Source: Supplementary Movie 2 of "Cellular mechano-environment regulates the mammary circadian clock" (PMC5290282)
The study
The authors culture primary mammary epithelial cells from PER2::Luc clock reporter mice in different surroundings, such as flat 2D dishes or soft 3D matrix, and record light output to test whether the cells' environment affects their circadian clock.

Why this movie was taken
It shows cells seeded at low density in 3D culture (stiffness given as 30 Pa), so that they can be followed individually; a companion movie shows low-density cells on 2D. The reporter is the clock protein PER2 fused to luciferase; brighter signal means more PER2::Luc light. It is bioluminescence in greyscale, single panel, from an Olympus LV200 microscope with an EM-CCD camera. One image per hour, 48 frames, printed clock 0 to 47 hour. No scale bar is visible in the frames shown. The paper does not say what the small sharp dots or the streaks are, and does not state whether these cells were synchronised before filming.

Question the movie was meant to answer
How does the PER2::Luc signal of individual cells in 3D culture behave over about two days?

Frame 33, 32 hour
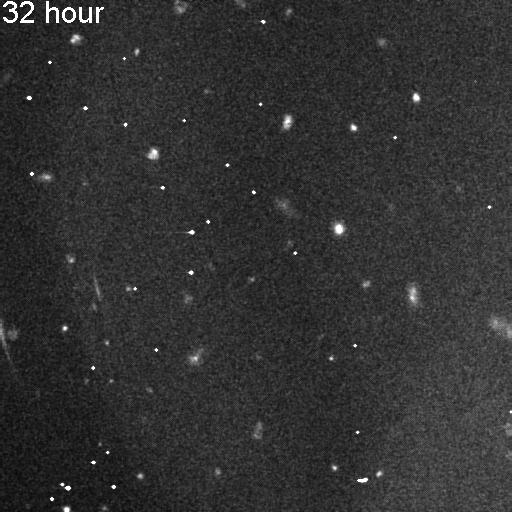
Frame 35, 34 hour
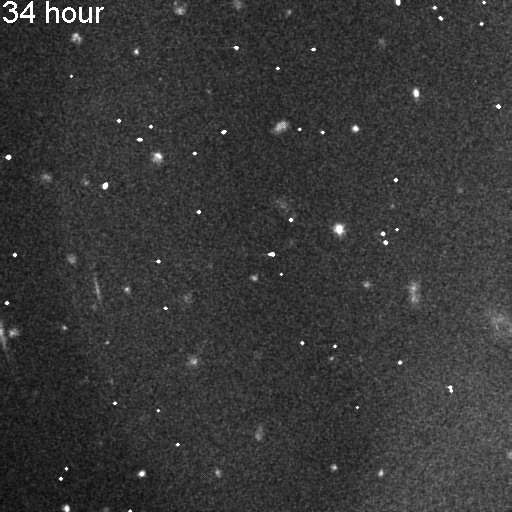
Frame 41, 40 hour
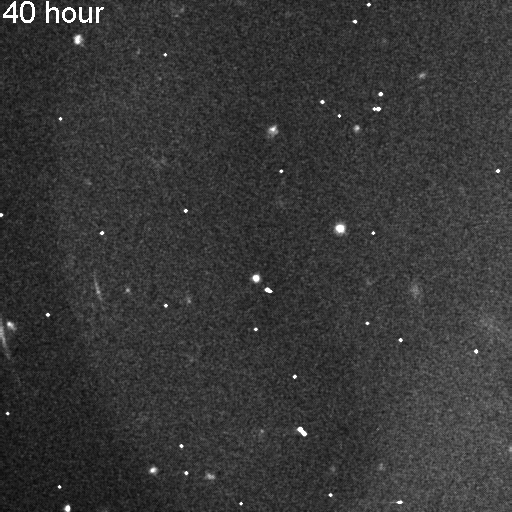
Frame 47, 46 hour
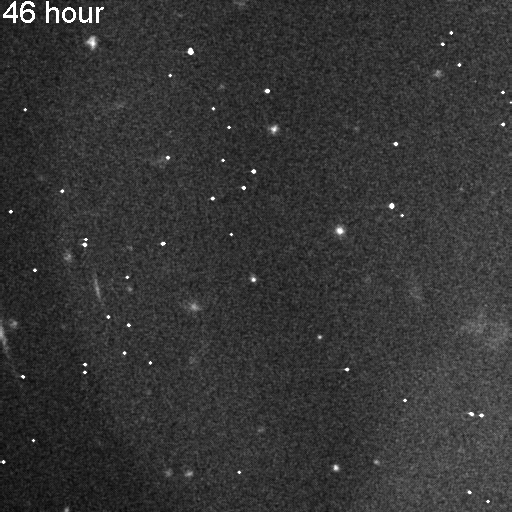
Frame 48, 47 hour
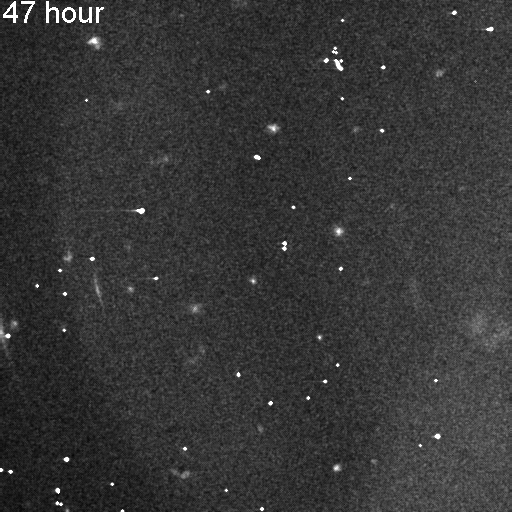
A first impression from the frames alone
Two separated cells close a long gap from both sides, and seem to speed up as the gap shrinks. Seen: the right-hand partner stays almost fixed for about 36 h. From about 37-38 h it shifts left while its neighbour shifts right, and they almost touch at 47 h. By eye, the step per hour is larger at 44-47 h than at 38-41 h. Both dim during the approach, so brighter halos cannot explain it. Other cells such as the one right of centre stay put, so it is not stage drift. Inference: an approach from both sides that speeds up at short range would fit cells pulling on shared matrix, or sensing each other, better than chance meeting. It would make single-cell 3D culture a temporary state during clock recording. The notes report the approach but not the late onset or the acceleration.

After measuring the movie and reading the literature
Two lone gland cells converge and appear to join
In soft 3D gel, one pair of isolated mouse mammary cells that had sat about 0.13 mm apart for 30 hours moved toward each other from both sides, closed fastest in the last few hours and appeared to touch; a second pair in the same film also joined, but there one cell did most of the travelling.

The approach is real; its cause is untested. I fitted both cells in every raw frame from 26 h on. For 30 hours they lie about 80 pixels apart, roughly 135 um by the Fig. 6a bar. The left cell starts first, drifting up from about 26 h and turning toward its partner by 32-35 h. The right cell barely moves sideways until 37 h, then travels left. Over the last ten hours they cover 27 and 32 pixels, and by 47 h the gap is 11 pixels, the left cell drawn out toward the right one.

The closing also speeds up, though not smoothly: a steady 5 pixels an hour from 39 to 44 h, then 8-10 once the gap is below about 63 um. The curve remains without the last, overlapping frame. Other movers show similar single-step bursts, however, so the speed-up is not shown to be special. 'Both dim' is true mainly of the left cell.

Stage movement and broad gel shrinkage fail: median drift is about 0.1 pixel and the nearest other body moved 0.4 pixel toward the meeting point. Strain confined to the space around the pair cannot be excluded.

Is it more than chance? Two joinings were measured in this one field; only one of the two is clearly two-sided. In the other, near the top, one cell does nearly all the travelling and its neighbour shifts only at the last step. A third is probable but not counted. Turning every track at random gives 0.29 joinings on average and two or more in 2% of trials, but both pairs were seen first, and my first count gave one joining, P=0.17. Cells in general show no leaning toward neighbours: 14 close pairs closed and 13 opened, and movers have no significant bias. Active migration and meeting are likely; partner influence at short range is about even odds; long-range sensing or pulling is not supported. In Movie 1 one acinus nears a small body, but not from both sides; the 2D movie could not be tracked.

The paper treats these as individual cells and does not appear to mention joining. Its traces stop at 30 h, after the top pair meets and before this one does.

The nearest known result is endothelial pairs on soft fibres, which approach each other with a rapid speed increase before contact. What is left is one example in primary mammary cells, in contrast to MCF-10A cells reported to stay in place. Many low-density fields with beads, a membrane label and myosin inhibition would decide it.

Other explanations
1. Chance encounter of persistent movers, then adhesion (about 45%). For: no population bias, similar speeds elsewhere, pair picked after being seen, P=0.17 on the first count. Against: P=0.02 for two joinings; null P=0.0225 for so large a closure, both post hoc.
2. Stage drift or broad gel collapse (<5%). Against: near-zero drift, nearest body moves 0.4 px, cells move in opposite directions with onsets hours apart. A strain confined to the 90 px around the pair cannot be excluded; it has no markers.
3. Halo or centroid artefact (<3%). Against: separate blobs to 46 h; acceleration persists without the last frame. The 47 h fit is less secure, as A is drawn out and overlaps B.
4. Overlap in projection with no touch in depth (10-15%, for contact only). The movie is a single 2D view and ends at near-contact. The second pair stays as one body for at least about 6 h after meeting.
5. Chemical cue rather than traction: cannot be separated here.

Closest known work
NEAREST, PMC10797481 (passages opened): endothelial pairs 200 um apart on soft deformable fibres extend and migrate toward each other; contact in 46.4% (n=28) v 3.9% (n=26) on stiff matrix; fibre alignment, then a rapid increase in migration speed before contact. Same: two-sided approach, late speed-up, soft matrix. Different: cell type, synthetic fibres, patterned pairs, hours. Left as new here: one example in primary mouse mammary cells, without mechanism.
PMC5338862 (passages opened): single melanoma cells in Matrigel migrate directedly and coalesce; single-cell coalescence was not seen for breast tumour lines.
PMC4366230 (passages opened): non-tumorigenic MCF-10A in Matrigel, >90% hold position and aggregates did not coalesce even in close contact; contrasts with this film, but a different cell source.
PMC6180647 (passages opened): printed MCF12A clusters in collagen I extend toward and fuse with neighbours up to 500 um apart; clusters, days.
PMC3972096 (passages opened): MCF10A in collagen, neighbouring cells join along aligned fibres.
PMC6478854 (search abstract only): contracting fibroblasts attract macrophages over hundreds of um.
PMC3326478 and PMC2567941, recalled, could not be opened.

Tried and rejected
Stage drift (median 0.1 px). Attraction among all cells (14 closing v 13 opening; cosine to nearest neighbour not significant). Smooth acceleration throughout: replaced by ramp, plateau at 39-44 h, then jump. First count gave only one joining (P=0.17) because the tracker lost the dim second mover at 18 h; repeated with its fitted positions. That repair was applied only to the pair already seen to join, which favours the claim. Probable third joining: one cell circles toward a neighbour and fades at 17-24 h, then a two-lobed body appears; identity through the dark gap unproven, not counted. Correction to my first draft: the two cells' travel is 27.3 and 31.9 px over 37-47 h.

